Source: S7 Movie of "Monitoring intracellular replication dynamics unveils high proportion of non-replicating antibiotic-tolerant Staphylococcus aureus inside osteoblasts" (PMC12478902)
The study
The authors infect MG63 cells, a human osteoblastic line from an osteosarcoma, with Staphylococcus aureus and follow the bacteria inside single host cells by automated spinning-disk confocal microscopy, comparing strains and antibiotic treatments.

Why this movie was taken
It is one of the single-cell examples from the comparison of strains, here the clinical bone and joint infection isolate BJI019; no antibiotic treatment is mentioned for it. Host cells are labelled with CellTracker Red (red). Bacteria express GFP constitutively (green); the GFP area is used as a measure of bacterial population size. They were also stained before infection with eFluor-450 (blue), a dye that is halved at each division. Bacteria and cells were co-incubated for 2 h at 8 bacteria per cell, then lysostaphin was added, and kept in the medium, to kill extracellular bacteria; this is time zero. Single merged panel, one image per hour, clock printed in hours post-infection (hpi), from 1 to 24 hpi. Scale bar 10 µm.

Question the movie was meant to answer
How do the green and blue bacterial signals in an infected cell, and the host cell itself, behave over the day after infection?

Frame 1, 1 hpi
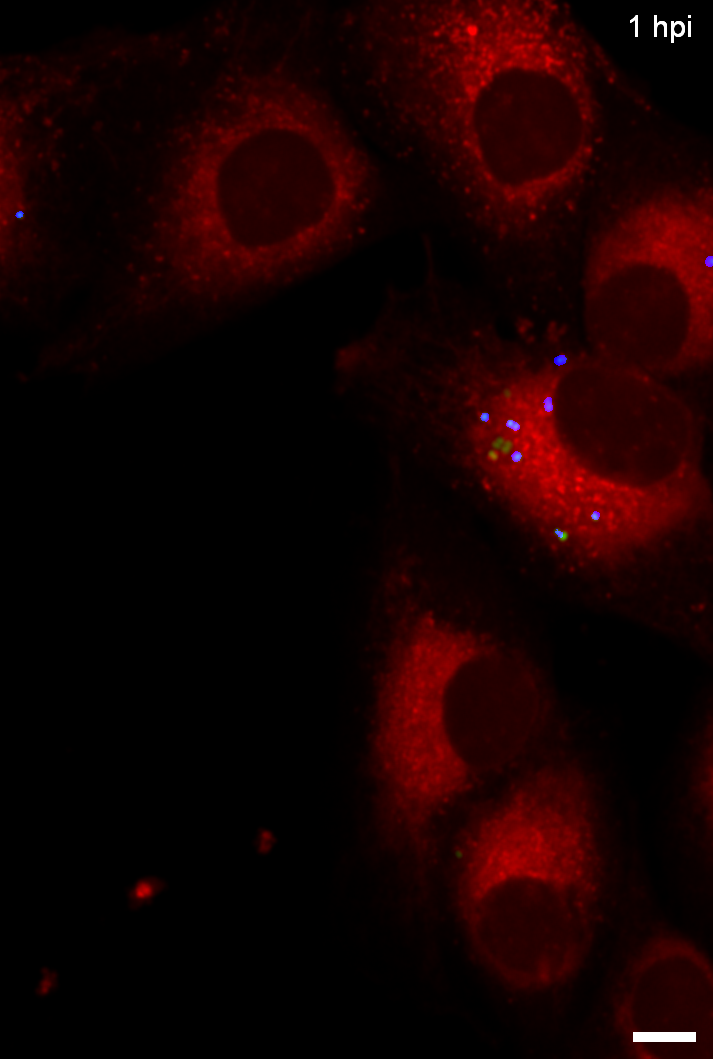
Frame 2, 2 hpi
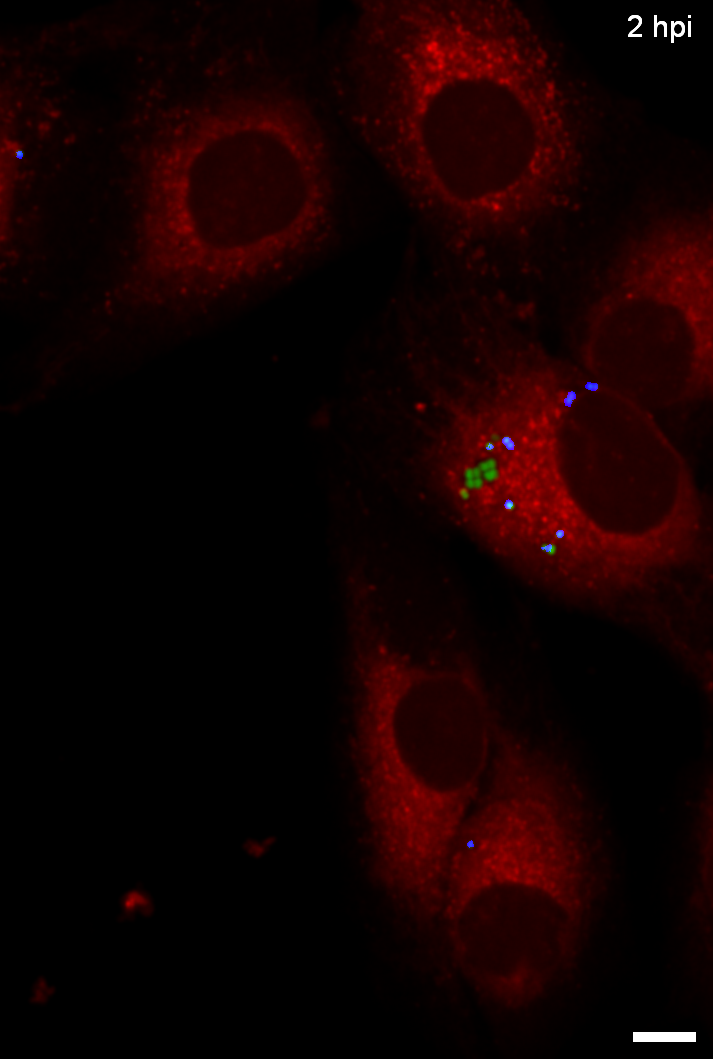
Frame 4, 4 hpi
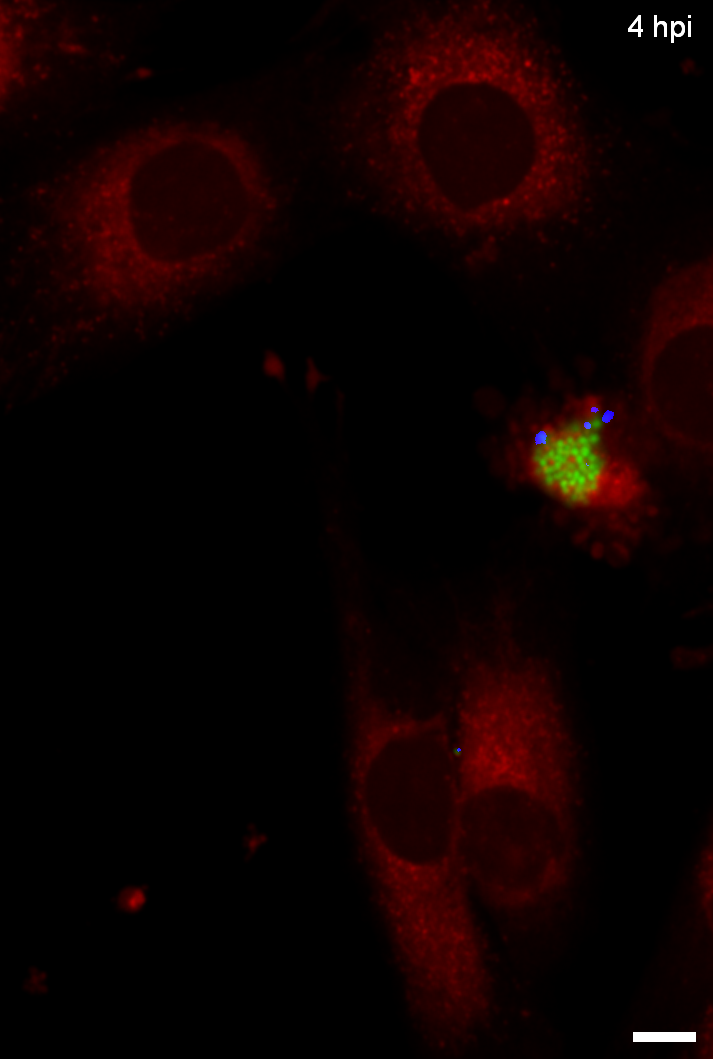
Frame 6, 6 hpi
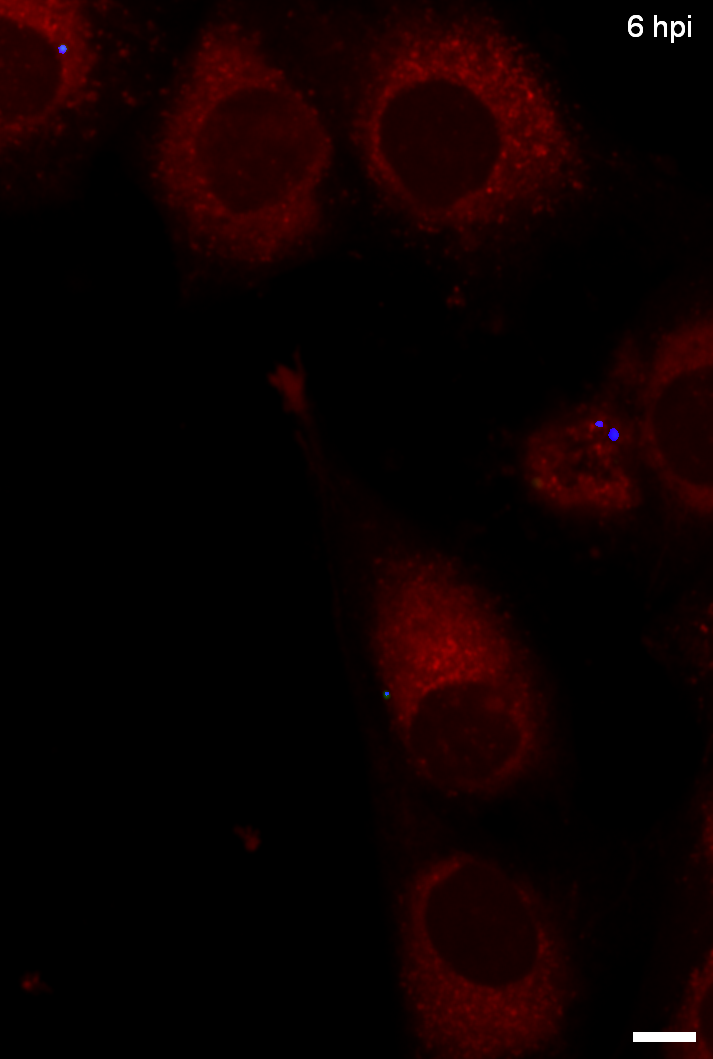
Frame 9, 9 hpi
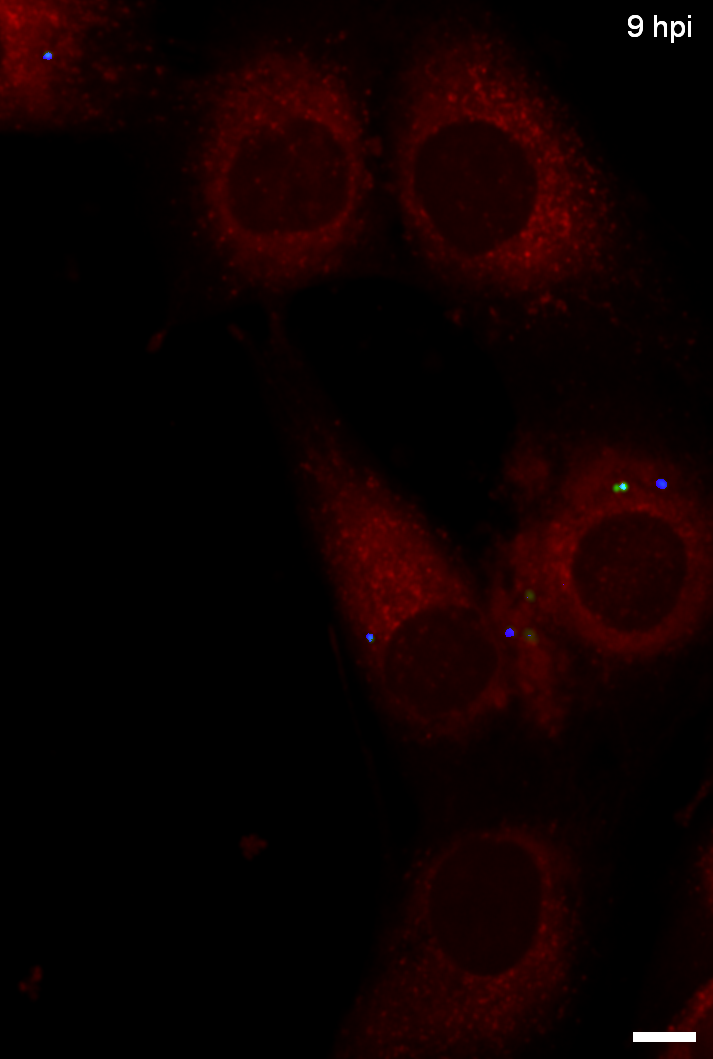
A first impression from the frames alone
Lineages of one strain start dividing at least four different times, and two wake after very long inactivity. Seen: growth is evident by 2 hpi in the first host, slow from about 10 hpi and fast after 14 hpi in the second, around 15-16 hpi in the elongated cell and around 21-22 hpi in the uppermost cell. In the last two, a single dual-labelled coccus keeps GFP for roughly 14 and 20 h, then dye falls below display as cocci appear. Known: S. aureus can persist in host cells without replicating. Inference: exit from inactivity occurs independently in each host, either at random or when a compartment changes. A bacterium that looks dormant for most of a day can still found a burst, which matters for relapse.

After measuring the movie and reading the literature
Bacteria in neighbouring cells start dividing hours apart
In one movie, two single Staphylococcus aureus cells inside neighbouring bone-derived cells began to multiply only after about 15 and 20 hours, while bacteria in another cell had begun by 1 hour, a spread that the source paper already measures across many cells.

What cannot be tested comes first. Raw z-stacks, raw dye intensity and a vacuole marker are not in this file, and blue is stored as on or off. So dye halving, unresolved pairs and the cause of waking stay open. Only two of the four onsets are measured.

The elongated osteoblast shows a faint green spot at 1 hpi and one dye-positive spot from 2 to 14 hpi. It is two-lobed at 15, four dye-free cocci at 16 and a larger group at 17. Then it stops: area goes only from 407 to 452 pixels over 18-24 hpi. Its dye area also dipped at 4, 6 and 7 hpi without division, so the case rests on the four cocci with no dye, not on the dip at 15. The uppermost osteoblast holds one dye-positive coccus that leaves the field at 3-4 hpi and is back at 5. Dye is steady to 19 hpi except in one dim frame, falls at 20 and is gone at 22, while green roughly doubles each hour from 21. Both cocci were present before the first host lysed at 4-5 hpi. Elsewhere spots come and go between frames, so focus matters, but these two are followed through their divisions.

Two corrections concern the early groups. Dye-free cocci are already in the first host at 1 hpi, so it started before the movie. The second host is in view only by 8 hpi, with a pair that has already lost some dye.

Late fast onset repeats in 3 of 5 other movies, all of other strains; S2 grows slowly and S1 does not divide.

The interpretation is partly supported. Different start times are seen; independence, chance and a compartment change are not tested. In four hosts a dividing group sits beside cocci that keep their dye, which suggests that the host cell alone does not set the time. 'Inactive' is too strong: only lack of division is seen.

The paper reports this directly. It speaks of replication 'after variable delays', and S7 Fig plots 57 start times for this strain, about 1 to 20 hpi, median about 12. Fig 3D plots the elongated cell's own curve, and the movie is the paper's example of an arrested fast phase. Panels marked 1h and 8h in Fig 3C resemble the movie at about 13-14 and 17 hpi; that comparison was by eye.

Earlier work describes reversible non-growing intracellular S. aureus and ties replication to vacuole escape. The finding is real and is the source paper's own result; nothing in the observation is left as new.

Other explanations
Several overlapping cocci at the start: an unresolved diplococcus cannot be excluded without raw z-stacks (about 10%), but the late onset would stand.
Other bacteria moving into focus: unlikely (about 4%); spots do come and go elsewhere in the movie, but here the same spot is followed through 1-2-4 cocci.
Uptake of bacteria freed by the lysed host: unlikely (about 2%) for the two late cocci, seen at 1-2 hpi, before lysis at 4-5 hpi; not excluded for the second host, off screen until 8 hpi.
Truly inert bacteria: cannot tell. Green roughly doubles before division, but one non-dividing S1 coccus drifts between about 7k and 18k. Non-dividing is the safe word.
Host-age or cell-cycle trigger: cannot tell.

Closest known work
PMC12478902 (opened, the source; nearest): same result, strain and cells, with 57 start times for BJI019. Nothing in the observation is left as new; only the cause of the timing is open there too.
PMC7198484 (opened, passages): growing and non-growing intracellular S. aureus by fluorescence dilution, reversible persistence; mainly antibiotic-treated macrophages, not onset times in untreated osteoblasts.
PMC9684519 (opened, passages): clinical isolates including BJI strains, dye dilution and time-lapse; ties replication to vacuole escape and agr; not single-coccus delay.
PMC8443034 (opened, passages): escape from the phagosome, then cytosolic replication in epithelial cells; no waking times over a day in the passages read.
PMC8865412 and PMC9600638 (openings of abstracts only): variable dormancy of intracellular S. aureus.

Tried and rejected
Dye-halving curve: impossible, blue is 0/255 only. Dye area as a division marker: unreliable alone, it falls to 11-15 px without division in the elongated cell. Pre-division GFP rise as a sign of activity: not above the drift in S1. Duplicate frames: none, every frame differs. Constant-rate versus age-dependent waking: not testable with two measured onsets.

